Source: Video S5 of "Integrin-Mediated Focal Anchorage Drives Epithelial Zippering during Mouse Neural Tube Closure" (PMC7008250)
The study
The authors examine how the fusion point between the two neural folds travels along the spine ("zippering") in mouse embryos, and test the role of integrin β1 in the surface ectoderm and neuroepithelium.

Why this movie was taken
It is one of five live recordings of wild-type embryos at E9.5, listed as an additional embryo. The embryo carries the unrecombined mTmG reporter, so membrane tdTomato (shown in grey) outlines cells. It was held in static culture and imaged by confocal microscopy at the open posterior neuropore and fusion site. Underlying signal was digitally removed to leave the surface ectoderm. Top panel: 3D view of surface ectoderm membranes. Bottom panel: same view with some cells near the zippering site coloured by hand (green, red, blue); colours mark cells and are not a reporter. Frames are 7 min 30 s apart; the field was re-centred by hand at each acquisition. No clock, scale bar or axis labels.

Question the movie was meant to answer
Do surface ectoderm cells near the fusion site change shape, arrangement or position over time, and if so how?

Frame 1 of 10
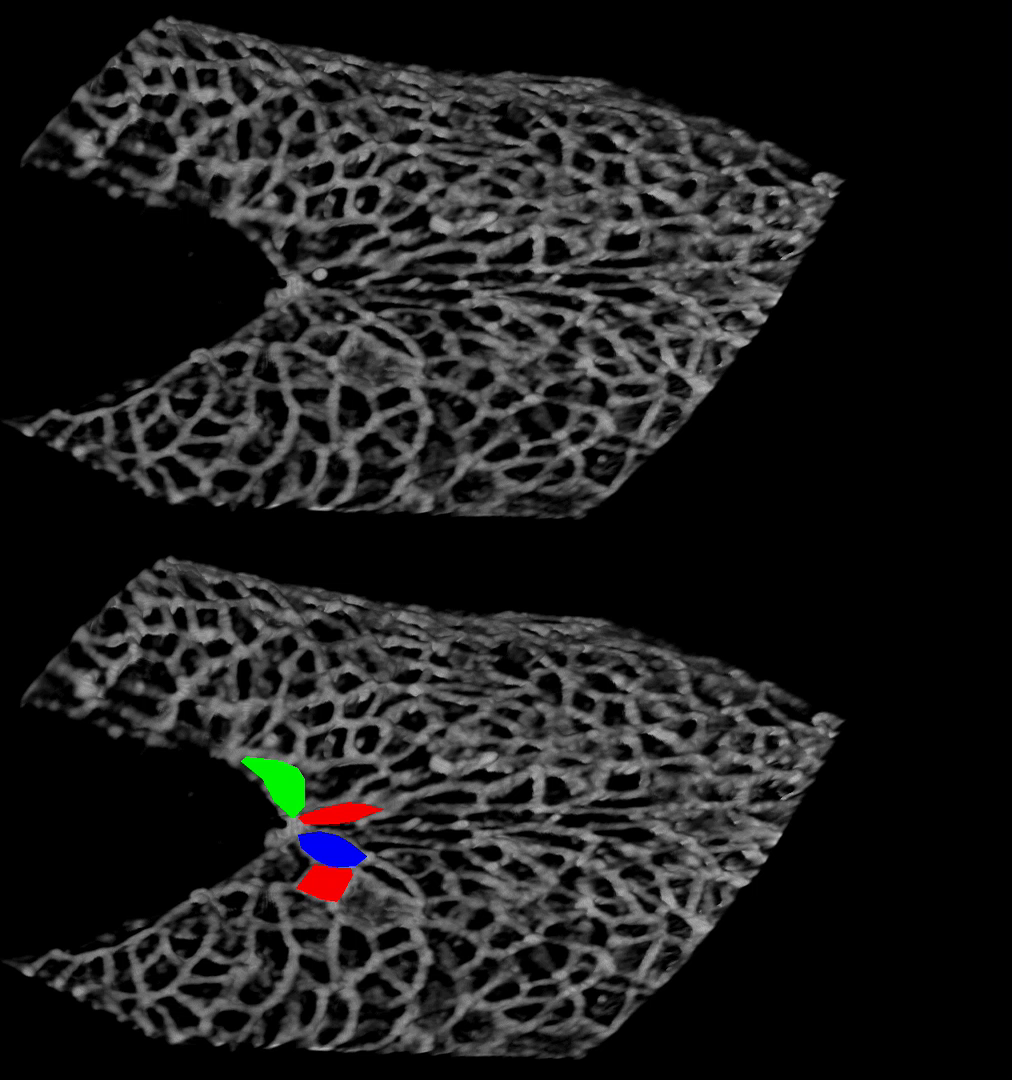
The surface ectoderm is closing over the spinal neural tube in this E9.5 embryo, and the two neural folds meet at the zippering point, the apex of the V-shaped posterior neuropore. Membrane tdTomato outlines the ectoderm cells. The neuroepithelium beneath has been digitally removed, so the dark gap is the open neuropore rather than missing tissue.

In mouse spinal closure, the fusion point normally travels caudally as facing ectoderm cells make contact across the gap. Earlier work describes actomyosin cables along the fold rims, fibronectin fibrils at the fusion site, and integrin β1-dependent shortening of the free borders of rim cells as they near it [PMC13754217]. None of these is labelled here. This wild-type recording asks whether individual cells hold their contacts and shape near the apex as closure proceeds.

At this moment the ectoderm is already organised around the apex. Several cells point narrow ends towards it, a fan resembling half a rosette. One marked cell still lines the open rim, with its sharpest tip pointing away along the rim and a narrow end at the fusion point. Two other marked cells reach or nearly reach the apex from the closed side, while a blockier one lies slightly lateral. Behind the apex, midline cells are stretched rostrocaudally, whereas lateral cells are more polygonal. This gradient suggests that cells elongate as they join the midline, though one frame cannot show that sequence. Laser ablation in other embryos argues against anisotropic tension as the cause and favours intrinsic changes such as rearrangement [PMC10618430].

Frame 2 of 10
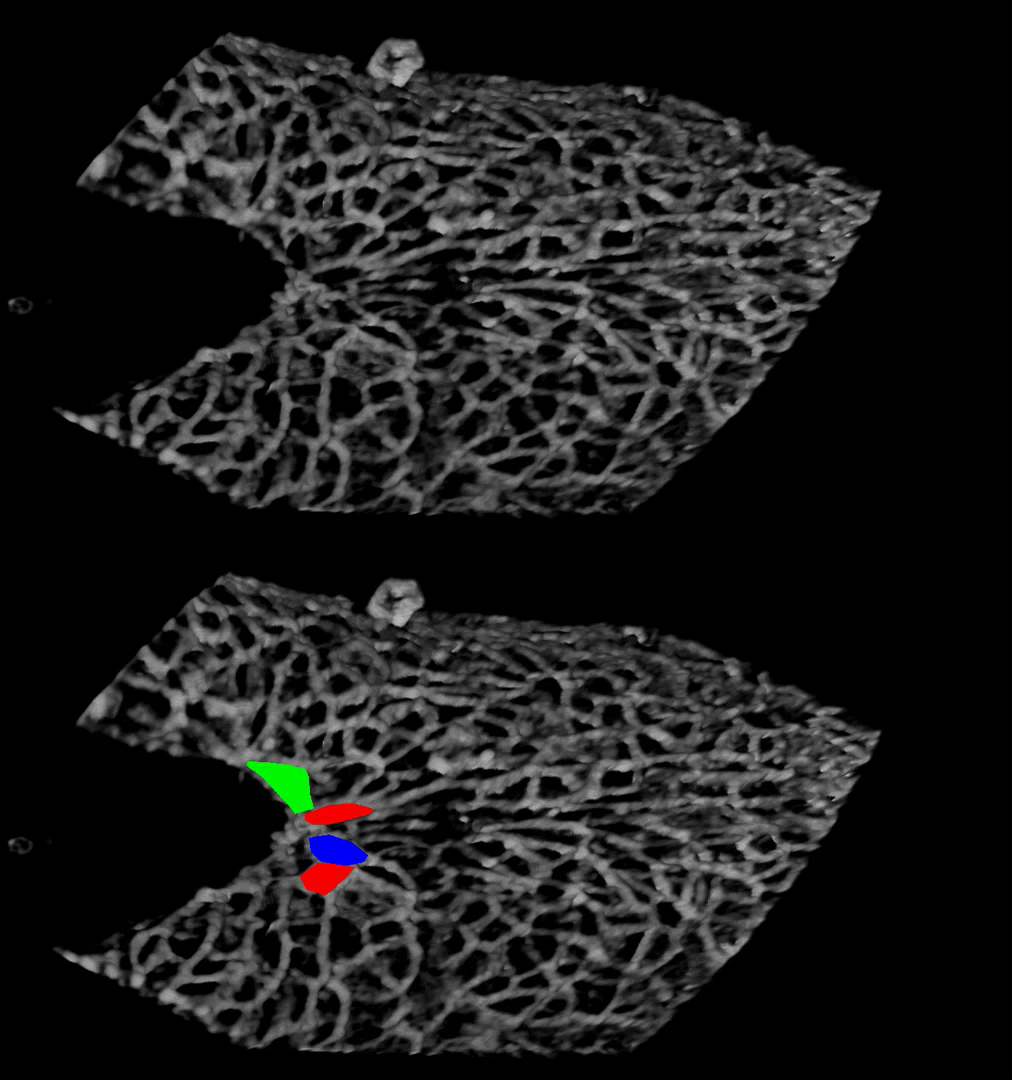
The ectoderm holds its arrangement around the zippering point over these 7.5 minutes, with only modest cell-shape changes. All four marked cells keep their order. The rim cell still borders the open neuropore with one end at the apex, so it has not yet been carried onto the closed midline. That end looks blunter, the two elongated marked cells are 10-15% shorter, and the blocky lateral cell now tapers more.

The surrounding ectoderm also changes: the closed tissue narrows mediolaterally by about 4%, more in one fold than the other, without lengthening rostrocaudally. Such a one-sided change could come from tissue drawing toward the midline or from a slight tilt. The changes in the marked cells could reflect cells pulling on shared contacts, but they are small enough that tilt and hand-drawn outlines could also produce them. The neuropore appears shorter partly because the field was re-centred, so its length is not evidence of closure.

The fan of cells therefore outlasts a single time point, as expected if contacts near the apex are fairly stable. One interval cannot show whether those contacts persist as zippering advances.

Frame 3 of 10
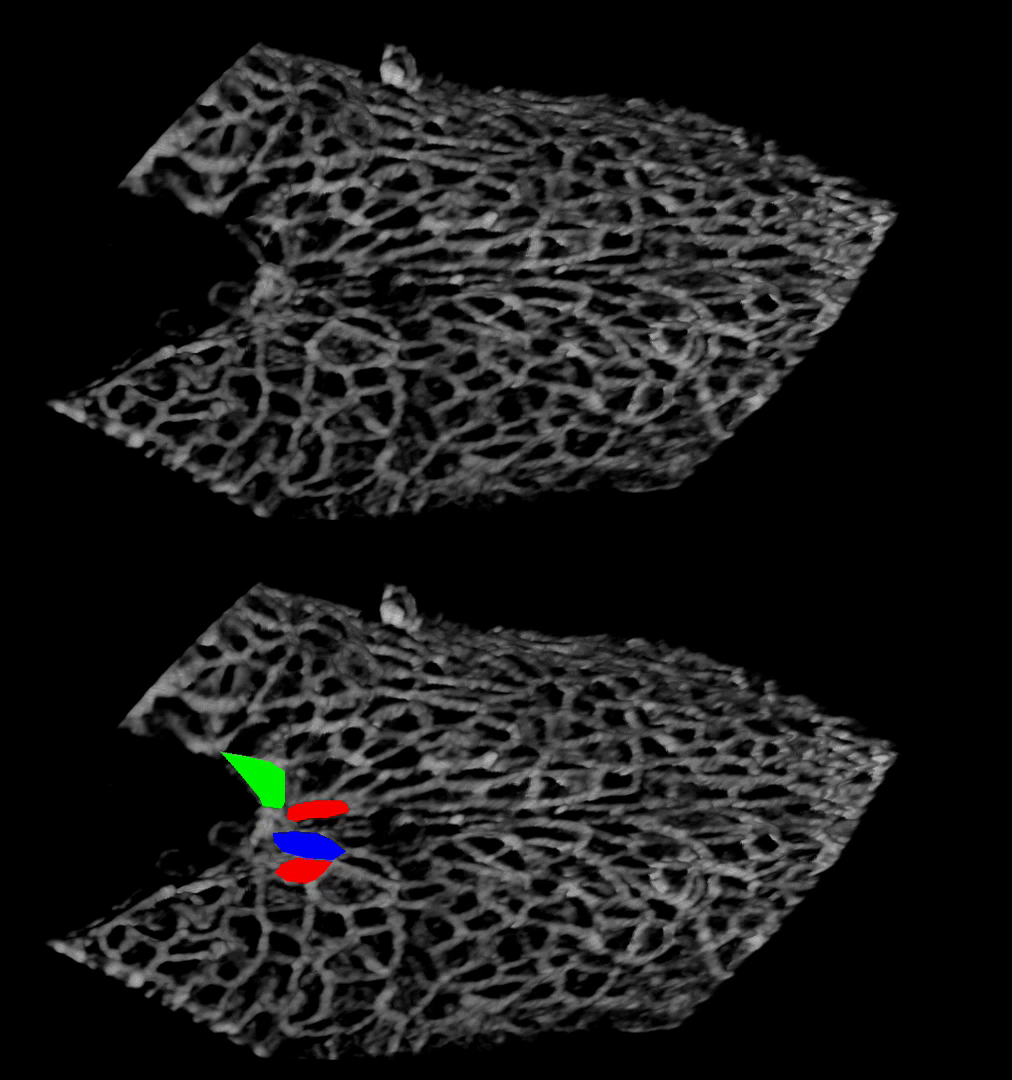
The ectoderm keeps its half-rosette while the whole sheet narrows, and the marked cells adjust their shape without changing neighbours. Away from the apex, the closed tissue contracts mediolaterally by about 6% and lengthens rostrocaudally by 3-4%, in both folds. That pattern resembles convergence toward the midline, although a change of viewing tilt between acquisitions could mimic part of it.

The middle marked cell now reaches further toward the apex than the elongated cell beside it, and is longer and slimmer again. Its shortening over the last interval was therefore not sustained, and may be pulsatile contraction or outline error. The once-blocky lateral cell flattens mediolaterally by about 14%, more than the tissue around it, as expected if it is being drawn into the midline's rostrocaudal alignment. The rim cell still borders the neuropore, its caudal tip sharp and its other end meeting the fusion point.

Membrane looks denser at the apex, and rounded membrane loops appear in the gap beside it. These could be ruffles, since ectoderm protrusions are known at mouse fusion sites, or blebs, which occur on the neuroepithelial surface [PMC4846376]. Shed cells or incompletely removed underlying signal are also possible. No clear advance of the fusion point is measurable over this interval.

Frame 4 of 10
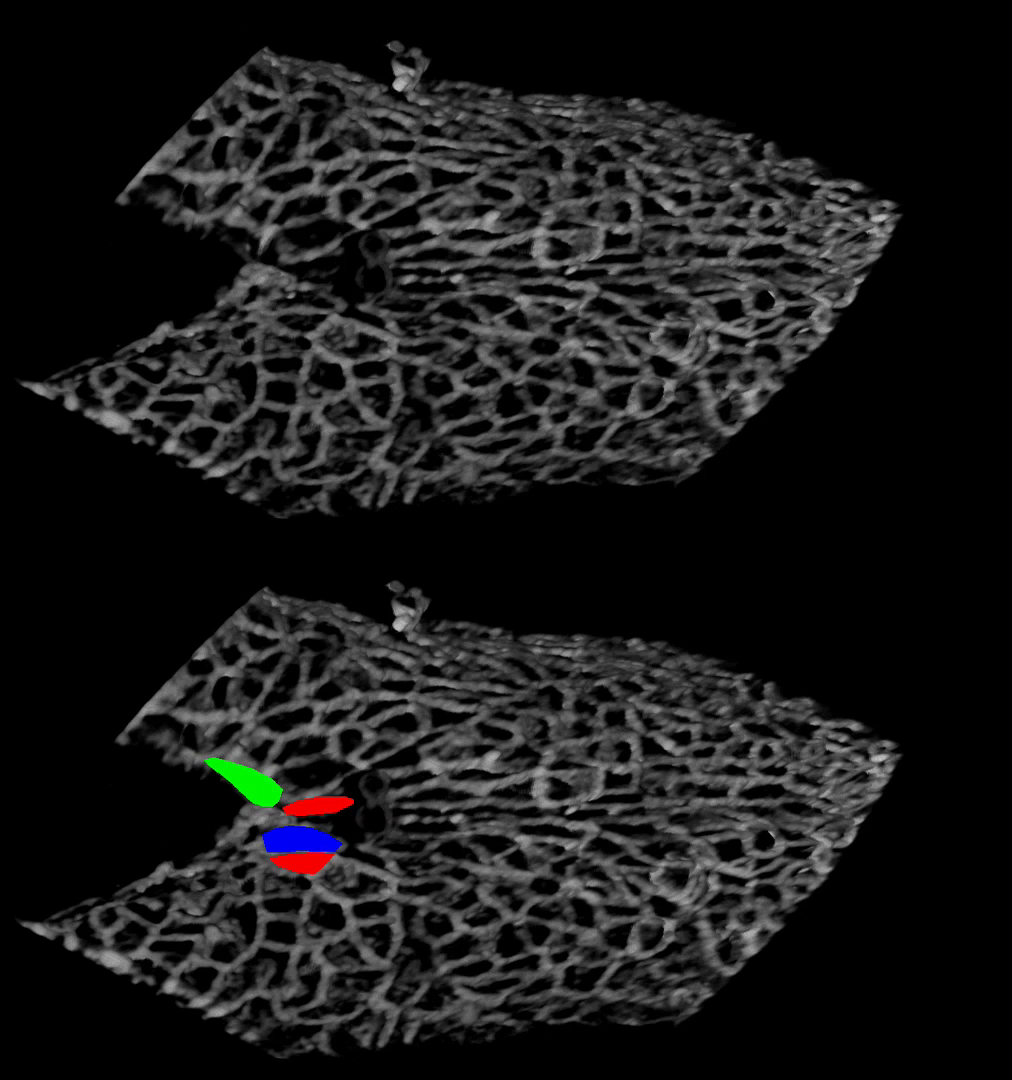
The marked ectoderm cells lengthen together while keeping their order around the zippering point. The two elongated cells on the closed side stretch rostrocaudally. The lateral cell, flattening since the last note, now lies as a shallow wedge against its neighbour. The rim cell becomes slimmer along the fold edge, its blunt end still at the apex. The wider ectoderm narrows mediolaterally by another 3% but does not lengthen, so the elongation is concentrated near the apex rather than being a stretch of the whole view. Cells deforming together around a stable focus would explain this, through pulling at shared contacts or active shape change, although outlining could add to it.

The membrane loops in the neuropore are gone, so they were transient or detached; dense membrane now spreads along the opposite rim beside the apex. This may be ruffling or an early contact, but no new cell pairing across the midline is resolved. Just rostral to the marked cells, two rounded membrane profiles lie touching in a dark patch. They could be daughters of a recent division, but no division was seen, and loose cells or incomplete surface extraction are equally plausible.

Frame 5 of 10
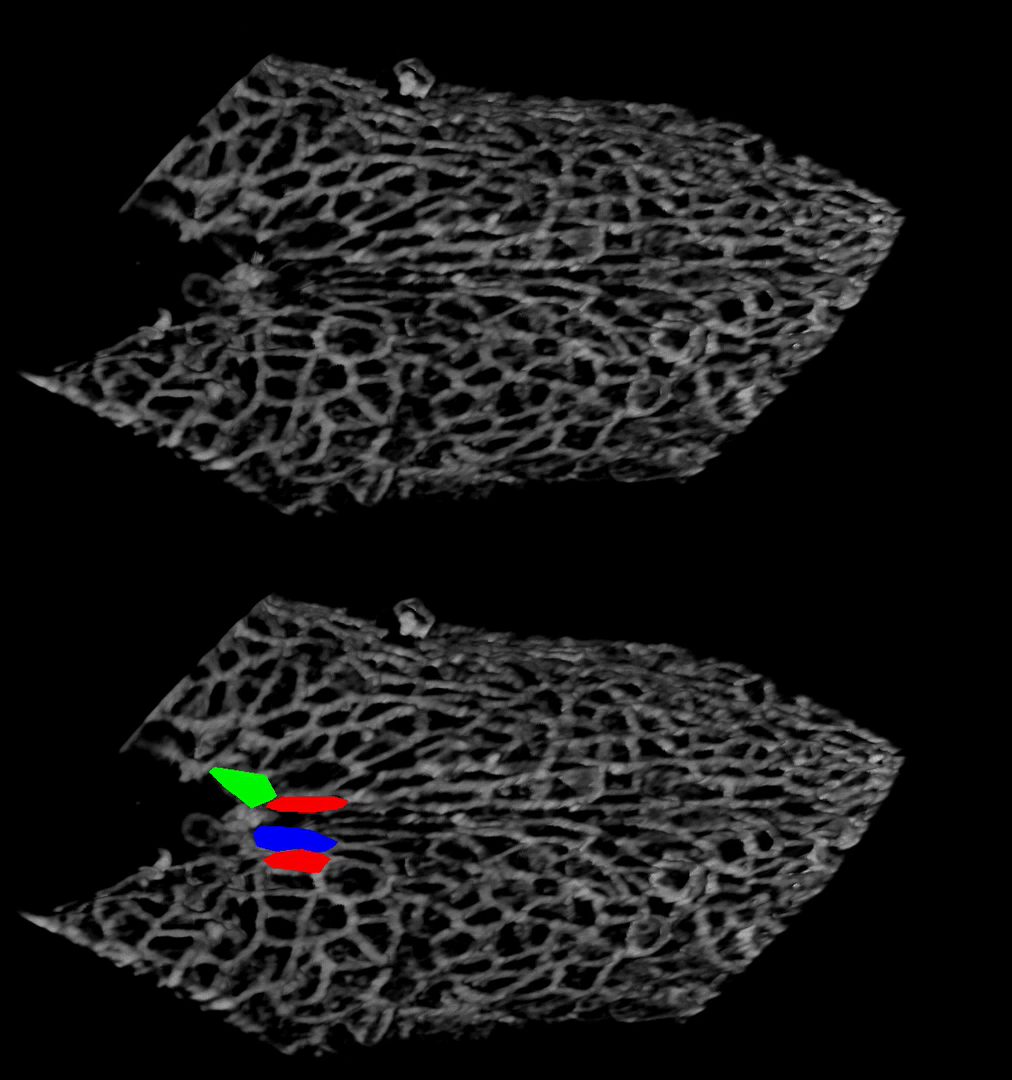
The marked ectoderm cells keep their order around the zippering point, but they no longer lengthen together, and the rim cell's border on the open neuropore shortens by roughly a quarter. This cell shrinks lengthwise and broadens into a kite, its end still at the apex. The elongated cell next to it becomes longer and slimmer along the rostrocaudal axis, the middle marked cell lengthens slightly, and the lateral wedge becomes more hexagonal. The tissue around them strains by only about 2%, so tilt alone would not shorten the rim border this much, though outlining error remains possible. In other wild-type embryos, rim cells constrict their leading-edge borders as they approach the zippering point [PMC13754217]. The same process would fit here, but one interval cannot separate it from a pulse.

Narrow midline cell borders now cross the former dark patch, and the paired round profiles are gone. That makes recent daughter cells less likely, and incomplete surface extraction or loose cells more likely.

At the apex, dense membrane is gathered into a compact knot, with a new round loop beside it in the neuropore. This could be a bleb, a ruffle or a loose cell. Such loops come and go between frames, so they do not show that the fusion point has advanced.

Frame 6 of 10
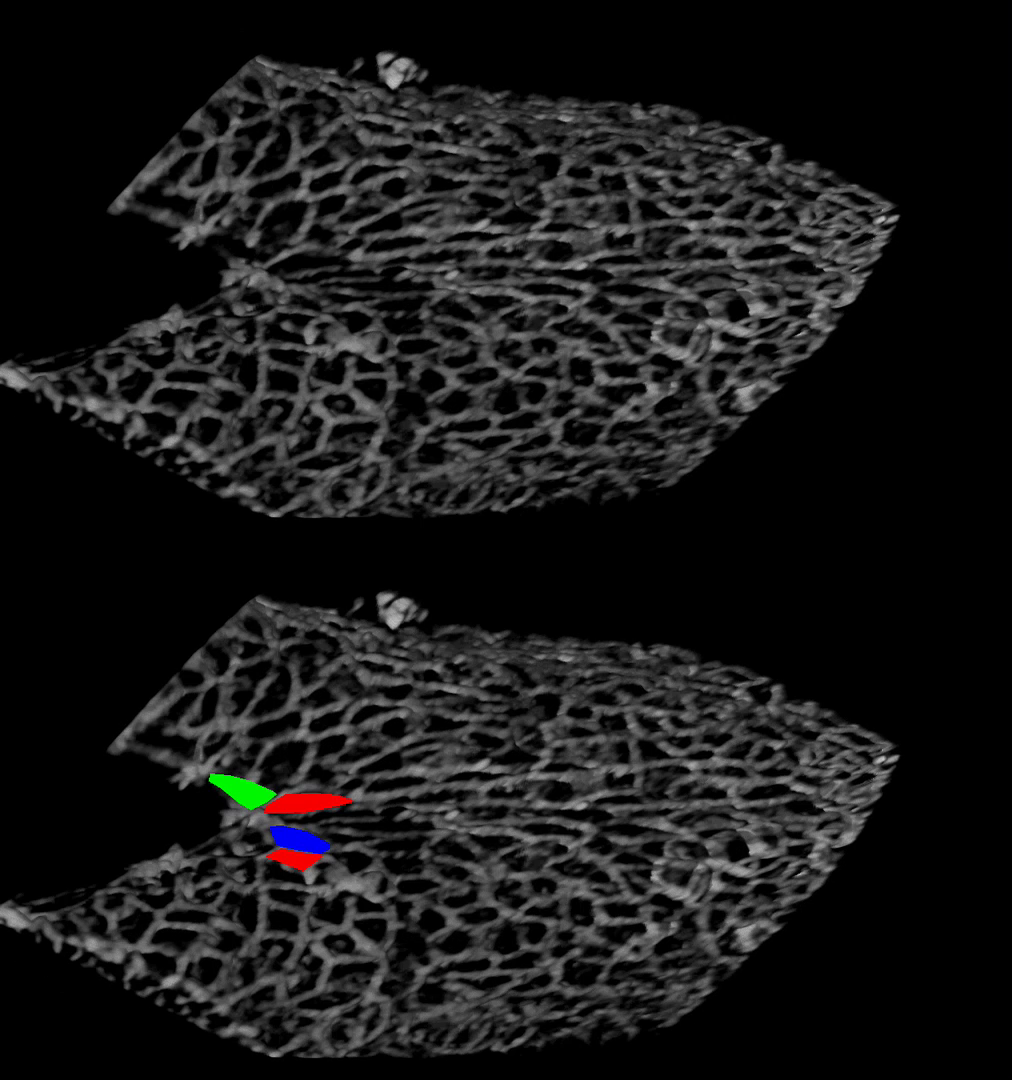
The marked ectoderm cells keep their order around the zippering point, but their outlined areas diverge: the rim cell's elongated neighbour enlarges by about a quarter while the other three shrink. The rim cell slims again with one corner still at the apex and loses about a fifth of its area. Its neighbour stretches into a longer, tapered wedge, and the two now share a longer edge. The middle marked cell shortens by about a quarter, mostly at its apex-facing end, and the lateral cell shrinks to a small wedge. Apical area pulsing or unequal pulling through shared junctions could explain this. The wider ectoderm changes by only about 2% in either axis, so tilt is a small contributor, but outlining may add to it.

The loop in the neuropore has gone while the membrane knot remains at the apex, so the knot is the more persistent feature. The opposite fold rim now forms a straighter edge running into it, and the neuropore just caudal to the knot is narrower. The rim may be taut as the folds approach, or more surface may have been retained in extraction.

Lateral to the marked cells, dense membrane now covers the site of a large round cell outline. Rounding for division, apical constriction or overlying material are all possible; no daughter cells are resolved. Advance of the fusion point remains unproven.

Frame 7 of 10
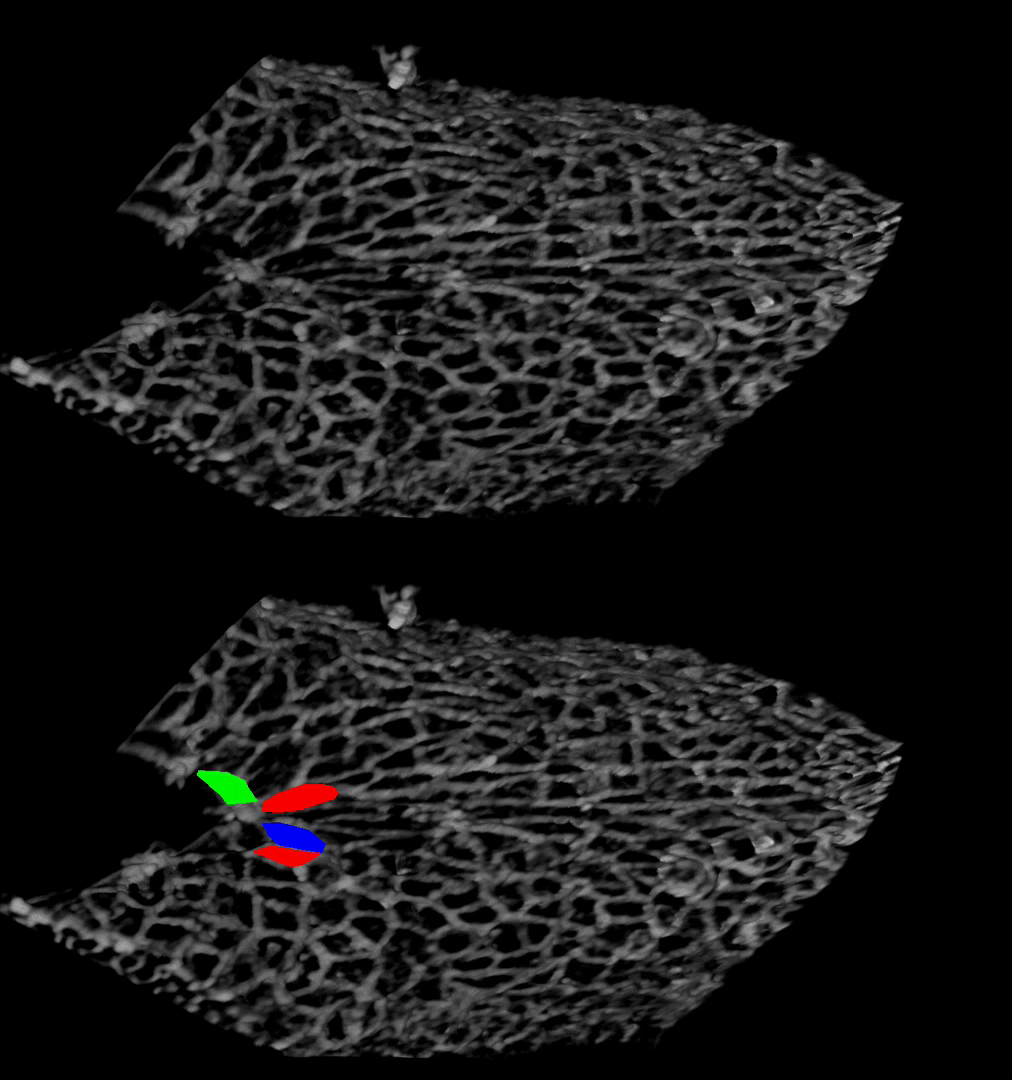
The marked ectoderm cells keep their order around the zippering point, but the rim cell and its elongated neighbour both shorten, and their shared edge shrinks to little more than a corner. The rim cell becomes a compact parallelogram whose wider end now faces the apex, with hardly any change in area. The neighbour shortens by about a tenth and thickens, so its area still increases. Their shared junction may be shortening, but no other cell has come between them, and outlining could account for it.

On the other side of the apex, the middle marked cell barely changes and the lateral cell lengthens rostrocaudally by about 15%. The surrounding ectoderm lengthens by only about 2% along the same axis. With no shared trend, local fluctuating changes in cell shape still fit better than progressive elongation of every cell.

The membrane knot persists at the apex and now bears a thin projection into the neuropore, possibly a ruffle or filopodium. The dense patch lateral to the marked cells has mostly cleared without resolvable daughters, making overlying material or a transient constriction more likely than division. The fusion point shows no clear advance.

